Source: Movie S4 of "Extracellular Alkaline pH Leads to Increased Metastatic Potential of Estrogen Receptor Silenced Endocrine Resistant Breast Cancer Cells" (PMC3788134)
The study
The authors use human breast cancer lines made by shRNA depletion of the estrogen receptor (ER) in MCF-7 cells, and ask how these and ER-positive lines respond to a change in the pH of the medium, in shape, signalling, motility and invasion.

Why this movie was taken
It is a reference recording of IM-26 cells (ER-silenced, derived from MCF-7) for looking at cell division; a companion movie shows parental MCF-7. From the methods for general growth recordings, cells were grown as a monolayer in a flask in DMEM at 37°C and 5% CO2 (normal culture, pH 7.4), with no pH change. Single panel, greyscale transmitted light that looks like phase contrast, no fluorescent marker. Methods give 20x magnification and one image every 5 min over 72 h, edited to a 14 h video; whether this exact timing applies to this file is unsure. No clock or scale bar is visible in the frames supplied.

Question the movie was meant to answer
How do the shape, attachment and number of individual IM-26 cells change over time in normal culture, including around any division?

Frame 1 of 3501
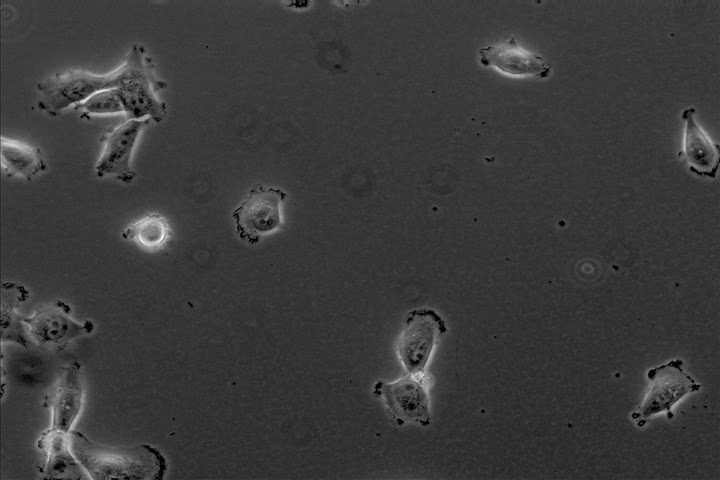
These IM-26 cells are breast cancer cells that have lost the estrogen receptor, and they live here as scattered, crawling individuals on the flask floor. Parental MCF-7 cells typically hold together in E-cadherin-joined epithelial islands; ER-silenced derivatives have been reported to shift toward a mesenchymal, motile state. Such cells normally grip the substrate through integrin adhesions and push their margins out by actin polymerisation. To divide, an adherent cell usually loosens its adhesions, rounds up under cortical tension and osmotic swelling, splits, and respreads as two daughters. With pH held constant, the recording asks how shape, attachment and number change in ordinary growth.

At the start most cells are in a spread, probably interphase state: they are flat, polygonal or spindle-shaped, with dark spots inside that are likely nucleoli. Ragged, phase-dense margins, often concentrated at one end or side, are probably membrane ruffles, suggesting polarised cells probing the substrate. A few cells touch in small loose groups, leaving much of the surface free.

One cell below the upper-left group is compact and bright, so it is thicker and less spread, yet a short process remains at its side. It may be entering mitosis, but poor attachment or early death would look similar in a single frame.

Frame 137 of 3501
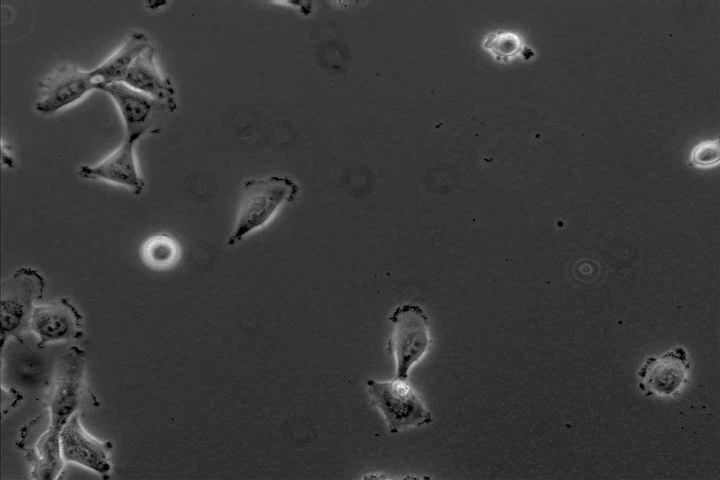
The compact cell has given up most of its grip on the flask and become a smooth sphere. Its side process shortens to a small remnant within about the first third of the interval, and the cell then stays round without a furrow or a second cell. This fits mitotic rounding, in which actomyosin tension and osmotic pressure oppose adhesion, and the smooth, unblebbed surface argues against active apoptosis. A detached interphase cell remains possible, because no chromosomes are resolved.

The isolated cell at upper right shows why rounding alone is not proof: it contracts to a near-sphere, partly respreads, then becomes compact again, all as one cell. Its adhesion is apparently reversible, probably through changing contractility.

The lone central cell turns from a disc into a wedge with a broad ruffled front and tapered tail, the polarity of a crawling cell. In the upper-left group, bodies pull apart but stay joined by narrow contacts, so cohesion is weak but not absent. No division has completed.

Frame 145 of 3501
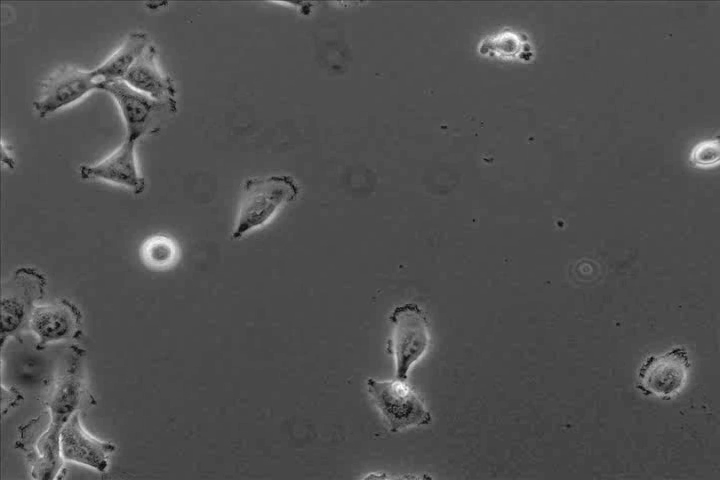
The round cell remains a single smooth sphere, with no furrow, elongation or blebbing. It is therefore still compatible with a cell held in mitosis before anaphase, but this short interval adds no proof, and cell number has not changed.

The other cells mostly rework their edges. The isolated upper-right cell, compact before, now puts out dark, knobby protrusions on both sides while its body stays thick and bright. It is probably trying again to grip the flask, although rounded knobs could also be blebs, where pressure pushes membrane off the cortex.

The wedge-shaped central cell draws its tail tip slightly toward the body while its ruffled front barely advances, consistent with actomyosin contraction releasing rear adhesions. The triangular cell in the upper-left group reshapes the small ruffles at its two free corners but keeps its narrow contact with its neighbour, so that weak link is still holding.

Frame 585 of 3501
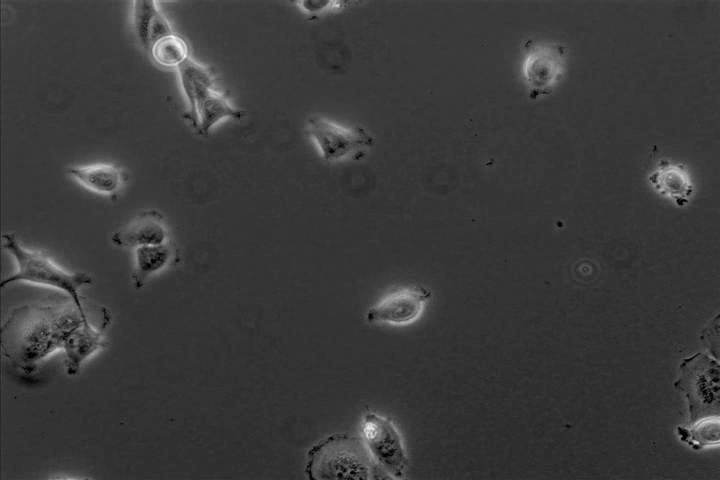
The round cell has divided, so its long rounding was mitotic, as suspected, and not detachment or death. It stays a sphere through the first part of the interval, then becomes two smaller, bright cells pressed together, consistent with cleavage by an actomyosin ring. Both daughters remain rounded for a while, then regrip the flask one after the other. By now both are flat and lie side by side, with ruffles mainly on their free edges. They have stayed in contact, although abscission cannot be resolved.

Elsewhere, crawling overcomes weak cohesion. The triangular cell's narrow contact with its neighbour stretches into a long tether, then gives way. The freed cell pulls in the remaining process and becomes a small spindle. The lower-centre pair parts the same way.

In the upper-left group, the outermost cell apparently shortens toward its neighbours and rounds into a smooth sphere. It may be the next mitosis, but has no furrow. The upper-right cell has respread without dividing, confirming its rounding was reversible.

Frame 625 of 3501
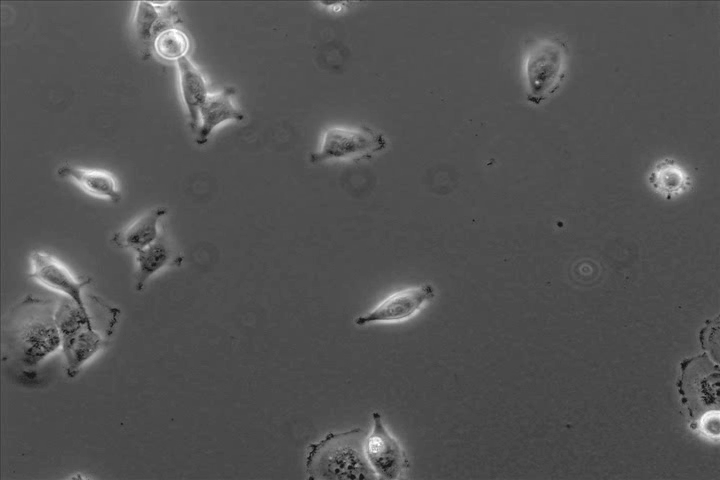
The cells are mostly trading broad margins for fewer, narrower grips, and no new division completes. The two daughters stay flat and in contact, but the wide ruffled arc on the upper one gives way to pointed corner processes and their shared contact narrows. They are probably pulling apart through adhesions at those corners. The central cell and the small freed cell draw out into spindles gripping at both ends.

The lower-left spindle shows retraction in steps: it loses one of its two outer processes early, then the other shortens and collapses into a thick, blunt end, while its link to the cells below holds. Contractility has probably overcome adhesion at that end.

In the upper-left group, the sphere is still round and unfurrowed, as before the first division. A cell at the lower right edge also withdraws its ruffled process and becomes a smooth sphere, a possible further mitosis. The compact knobby cell at far right rounds more evenly but keeps its knobs, which looks less like mitotic rounding.

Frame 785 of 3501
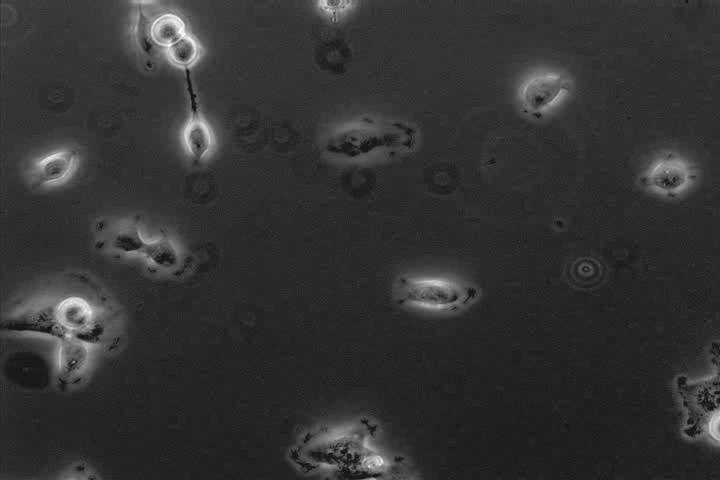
The cells keep remaking their attachments, and no division completes. The lower-left spindle loses its far-end grip and shortens toward its retained link, probably by actomyosin contraction, until it rounds into a smooth sphere against its flat neighbours. It may now be in mitosis, but has no furrow.

In the upper-left group, the paired round cells are not daughters. The original sphere stays whole while its neighbour contracts and rounds beside it. Another neighbour crawls away, drawing their contact into a long, beaded tether that still holds.

The upper-right cell again rounds, briefly with knobs, then respreads and partly contracts, still one cell. The lower-central spindle draws in its tail, rounds, then spreads again further along, consistent with a cycle of rear release and front attachment. The two daughters swivel together and stay joined at a narrow waist, weakening my suggestion that they were separating.

Darker margin specks in the latest frame coincide with an overall image change, so they need not mean new ruffling.

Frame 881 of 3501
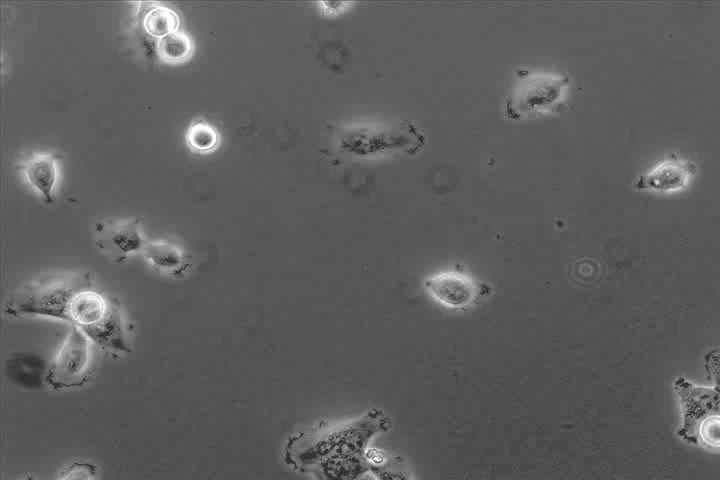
Loss of attachment now spreads to another cell, while no division completes. The cell that had crawled from the upper-left group stops advancing: while still tethered it draws in its free end and rounds up, recoiling only slightly toward the group, and only then does the tether thin and break. Its leftover stub is soon absorbed, leaving a smooth, isolated sphere. Mitotic rounding is plausible, with cortical tension pulling on the failing link, but simple detachment is not excluded.

The three earlier spheres, in the upper-left group, lower-left cluster and lower right, also remain round without a furrow. The upper-left neighbour has become as smooth and bright as its partner.

The two daughters narrow their contact to a thin neck as their bodies move apart, so my earlier idea that they were separating regains support, although they remain joined.

The far-right knobby cell stretches into a two-ended spindle without dividing, and the upper-right cell flattens again, both favouring reversible contraction. The lower-central spindle extends and then withdraws a rear process, probably another cycle of grip and release.

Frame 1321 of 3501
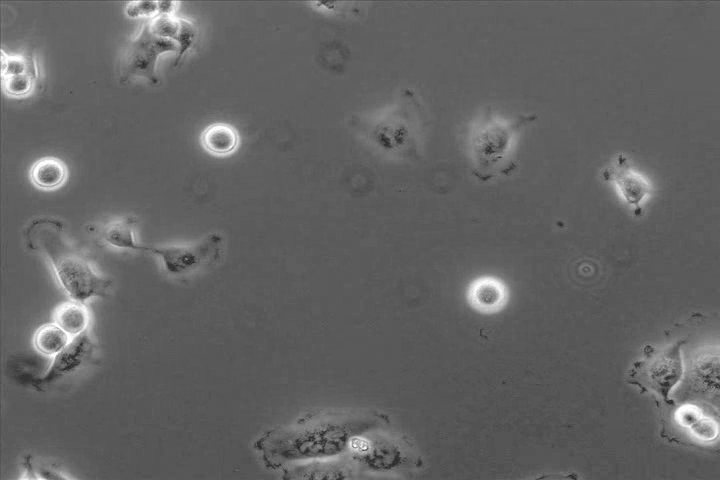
Several rounded cells now finish mitosis. The lower-right sphere cleaves about midway through the interval, and its two small, bright daughters are still rounded and pressed together. Slightly earlier, one upper-left sphere splits into two small cells. These later lose their roundness, and at least one is regripping the flask. Its partner probably divided too, since a bright pair now lies there at the field edge. Prolonged rounding in these cells was therefore mitotic.

More cells also let go. In the lower-left cluster, the lowest flat cell rounds early and is drawn against the older sphere; neither divides, so that pair is not daughters. The left spindle withdraws its tail and the lower-central cell contracts, both becoming smooth spheres. They and the earlier isolated sphere lack furrows, so mitosis is likely but unproven.

The first two daughters briefly meet broadly again, then stretch their link into a thin tether as the outer one crawls away. It may be a retained midbody bridge or an adhesive contact. The flat lower-left cell swaps its broad ruffled arc for one narrow front, refocusing its protrusion.

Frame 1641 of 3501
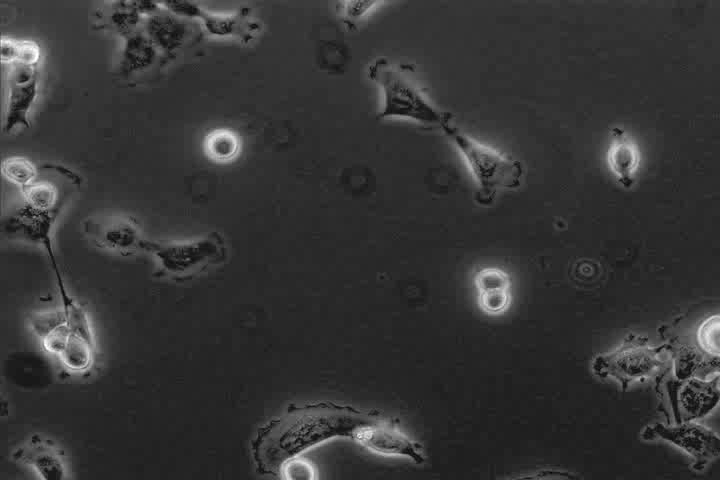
Mitosis now finishes in several of the cells whose rounding was unproven, so most of that detachment was preparation for division. In the lower-left cluster, both spheres apparently cleave early and close together, leaving about four small cells that flatten while staying packed. Later the lower-central sphere splits, and the left one follows near the end; both pairs are still rounded. The isolated upper sphere remains unfurrowed, so a prolonged mitosis, arrest or simple detachment are all possible. The lower-right and upper-left daughters have regripped the flask, completing their division cycle, while new spheres at the right and bottom edges may be the next mitoses.

Contacts also form between crawling cells. Two upper-central cells approach, narrow their facing ends and meet, so end-to-end joining need not mean sisterhood. The flat lower-left cell re-expands a broad ruffled front while its link to the dividing cluster draws into a long tether, suggesting its narrow front was temporary. The first two daughters remain bridged, their neck now thicker, which argues against imminent separation.

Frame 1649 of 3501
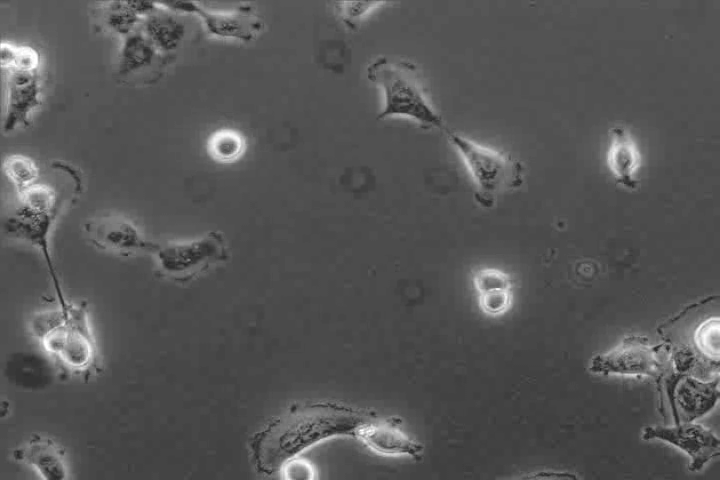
Cell number does not change over this short interval, but the newest daughters appear to begin regripping the flask. In the lower-central pair, the upper daughter loses some of its smooth outline and pushes out small corners while its sister stays round. This is probably the start of post-mitotic respreading, as adhesions reform and cortical tension falls, and it again suggests that sisters reattach one at a time. The left pair also looks slightly less regular, though this is less certain.

The two upper-central cells lose the small dark protrusions where they met, leaving a thin, straight link between tapered ends. Their new contact is probably under tension from both cells, so it may not last. The flat cell beside the right-edge sphere shows a fuller ruffled arc, consistent with actin-driven spreading, although the overall brightness shift makes faint margins hard to compare.

The isolated upper sphere and the right- and bottom-edge spheres remain unfurrowed, so their fates are still open.

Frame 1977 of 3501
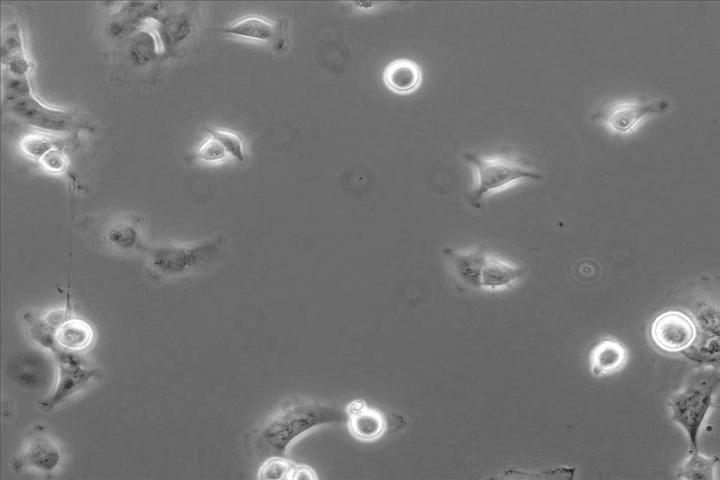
Mitosis completes in more of the rounded cells while others begin to let go. The isolated upper sphere cleaves in the first third, so its long rounding was mitotic rather than arrest or simple detachment. Its daughters stay rounded for much of the interval and are now flattening side by side. The bottom-edge sphere splits only near the end; the large right-edge sphere remains undivided.

Respreading times vary: the lower-central daughters flatten early and swivel around each other without losing their broad contact, while the left pair remains mostly rounded. Adhesion probably returns at different rates.

The upper-central link breaks early, as its tension suggested, and its upper cell then contracts to a sphere while its lower partner stays spread. In the lower-left cluster, one compact cell rounds early beside its packed neighbours; it is probably the older flat cell, which had already drawn itself in, and not one of the new daughters. The cell beside the crescent-shaped cell also rounds, and the right-hand cell draws its group contact into a fine tether, then rounds last. None of these four has a furrow, so mitosis is only probable. The first two daughters remain bridged.

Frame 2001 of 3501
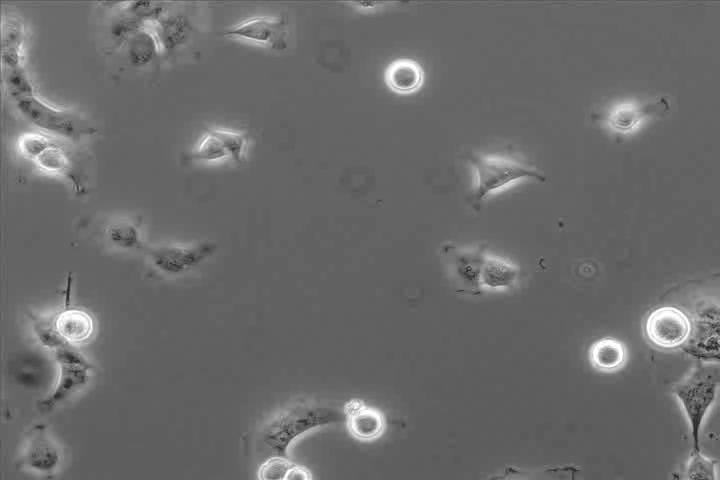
The cells mostly continue letting go of old contacts, and no division completes. The long tether between the young pair at upper left and the lower-left sphere lasts through most of the interval. Its lower end thickens as the sphere shifts slightly toward it, then the link gives way late, leaving a straight stub on the sphere and a short hooked process above. The shift suggests the tether was under tension, probably from cortical contraction as the sphere rounded. It stays undivided.

The recently rounded right-hand cell absorbs its last small bump to become a smooth sphere, fitting late mitotic rounding but not proving it. The upper-right cell also thickens and thins its process to a remnant, another contraction that may again be reversible.

Regripping continues in parallel: the lower of the upper-left pair dims and broadens, and the isolated upper sphere's daughters flatten further. The other spheres remain unfurrowed, and the bottom-edge daughters stay rounded.

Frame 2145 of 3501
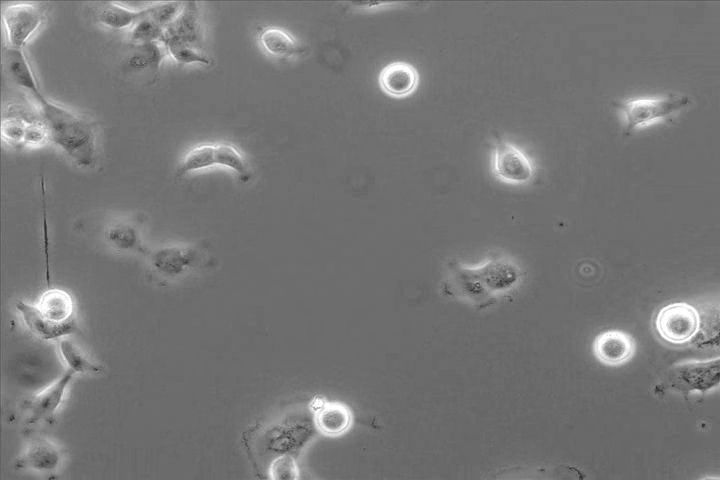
No division completes, but the lower-left sphere rebuilds a long link toward the young pair above it. Its stub lengthens along a straight path until it spans the gap about a third of the way through, while the sphere stays smooth and unfurrowed. My earlier note that the link gave way may be wrong: part of it may simply have gone out of view. Otherwise the sphere has regrown a thin process, possibly along adhesive material left behind. The sphere then shifts slightly upward, while the line's top end is faint at the last frame, so a firm connection is unproven.

The upper-right cell respreads into a spindle, so its contraction was again reversible. Two other cells, the upper spindle and the formerly triangular cell at right, contract to compact bodies with tails and no furrow. At the right edge, a tapered cell loses its stretched tail late and recoils into a broad front, probably as adhesion fails under contraction.

The earlier isolated sphere's daughters draw out into a joined arch, gripping at their outer ends. The remaining spheres stay undivided.

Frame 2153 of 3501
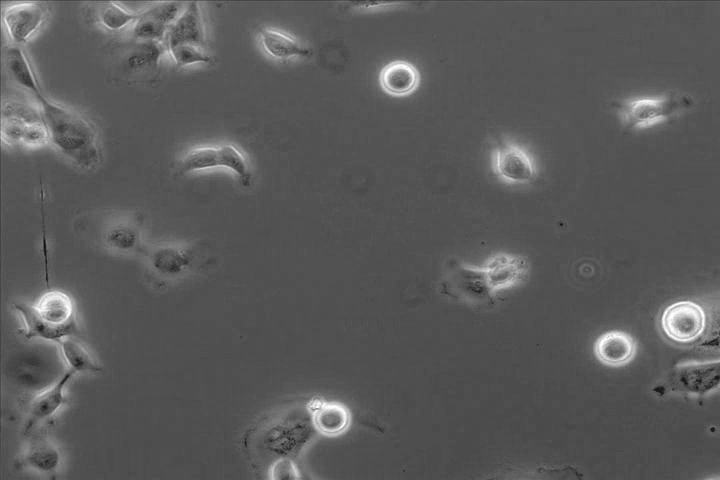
A cell in the flat right-centre pair abruptly loses its smooth, spread form. Its side is still fairly even early on, with a small dark nub at its free edge, but it then thickens and breaks into bright-rimmed folds or bulges while its partner stays flat and attached. Strong cortical contraction, raising pressure and pushing out blebs, is the likeliest cause. Dorsal ruffling or early cell death could look similar, and this irregular surface differs from the smooth spheres that went on to divide.

The upper spindle moves the other way: compact before, it lengthens again toward its tail, so its contraction was reversible. The young pair beside the upper-left cells is still rounded. Its rims fade only slightly once the dimming of the whole field is allowed for, so regripping has barely begun, if at all.

The lower-left sphere's line persists, but its upper end is still faint, so connection remains unproven. The right-edge sphere shifts slightly without cleaving, and no other sphere shows a furrow, so cell number is unchanged.

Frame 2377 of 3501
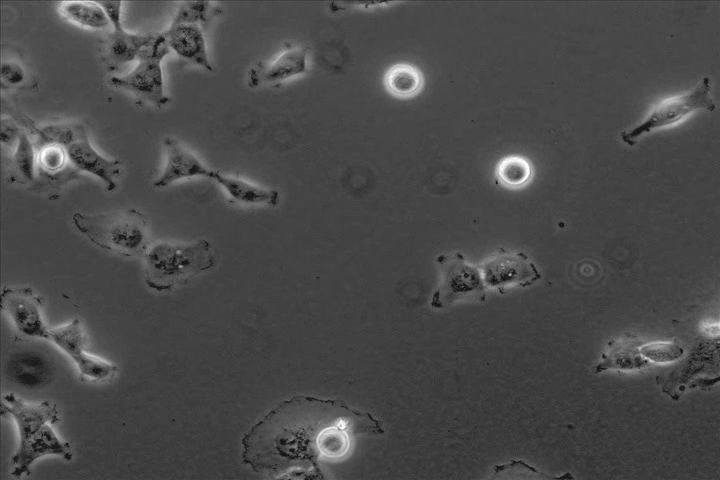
Two more spheres divide, so their rounding was mitotic. The right-hand sphere elongates and splits into two bright cells, which regrip in turn: the left daughter flattens and ruffles while its sister is still lens-shaped.

The lower-left sphere leaves its flat neighbours and travels up its line, about six of its own diameters, while the isolated spheres stay put; the line was therefore probably a load-bearing connection. On reaching the upper-left group it apparently cleaves, because two rounded bodies briefly lie side by side. One seems to flatten into the group. The other stays round, with a radius about three-quarters that of the arriving sphere, close to the four-fifths expected after an equal division.

The formerly triangular cell stretches into a spindle, then withdraws both ends and rounds into a smooth sphere, probably entering mitosis. The folded cell in the right-centre pair smooths early and lies flat, which fits transient blebbing or ruffling better than death. The arched sisters crawl apart, thinning their link to a narrow neck. The large right-edge sphere is lost at the field edge, its fate unresolved. The upper isolated sphere and the one beside the crescent-shaped cell stay undivided.

For a short stretch around these divisions all cells change shape about twice as fast, so recorded time is probably skipped or compressed there and the speeds are unreliable.

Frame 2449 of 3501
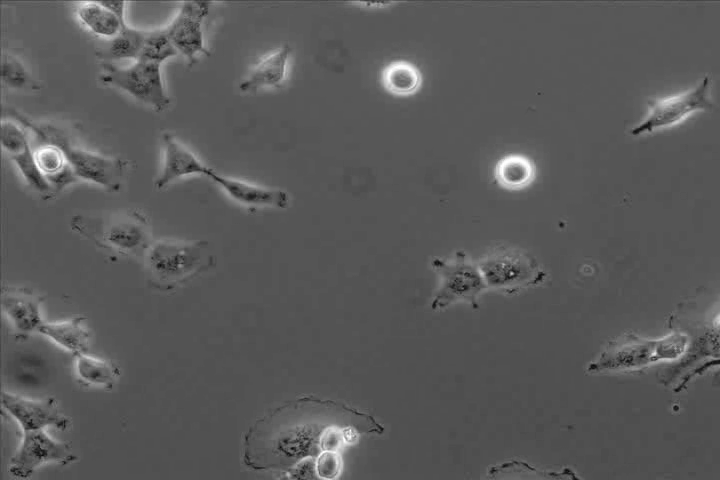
The round cell beside the crescent-shaped cell divides, so its rounding was mitotic. It stays a sphere at first, then elongates along the crescent cell's edge and quickly pinches into two, as expected when the spindle lengthens in anaphase and an actomyosin ring closes. Both daughters stay compact and pressed together, still before respreading. The small knobby body on the upper one was there before cleavage, so it is not a third daughter; it may be a bleb cluster or a cell fragment.

The slower sister of the right-hand division now regrips. It gradually loses its smooth lens shape and flattens into an angular cell, while keeping its contact with the first-spread daughter. This again shows sisters reattaching one at a time.

In the lower-left chain, the middle cell briefly contracts and then respreads without dividing. The outer arched sister lengthens away, but its neck holds. The two isolated spheres remain unfurrowed, and the small round cell in the upper-left group, probably a daughter, has not yet regripped.

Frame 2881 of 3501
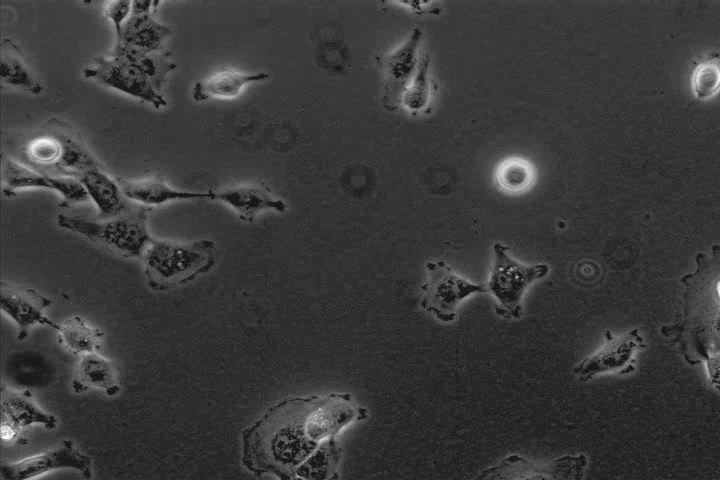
The upper isolated sphere divides early, so its long rounding was mitotic. Its daughters then show that attachment does not return in a single step: they briefly lengthen, one bending into a curve, round up again against each other, and only then flatten, the upper one first, ending as elongated cells side by side. Cortical contractility probably competes with new adhesions before spreading wins.

The daughters beside the crescent cell also respread at different times, the lower well before the upper, which still looks thick.

The right-hand sisters complete their separation: their contact stretches into a thin tether that breaks late, freeing the left one to crawl alone. The arched sisters' neck lengthens yet holds, while the inner sister joins the left-hand group.

The upper spindle rounds midway with a knobby remnant, then respreads undivided. The upper-right cell contracts at the field edge, fate open. The other isolated sphere stays unfurrowed. The probable daughter in the upper-left group becomes oval but has still not spread.

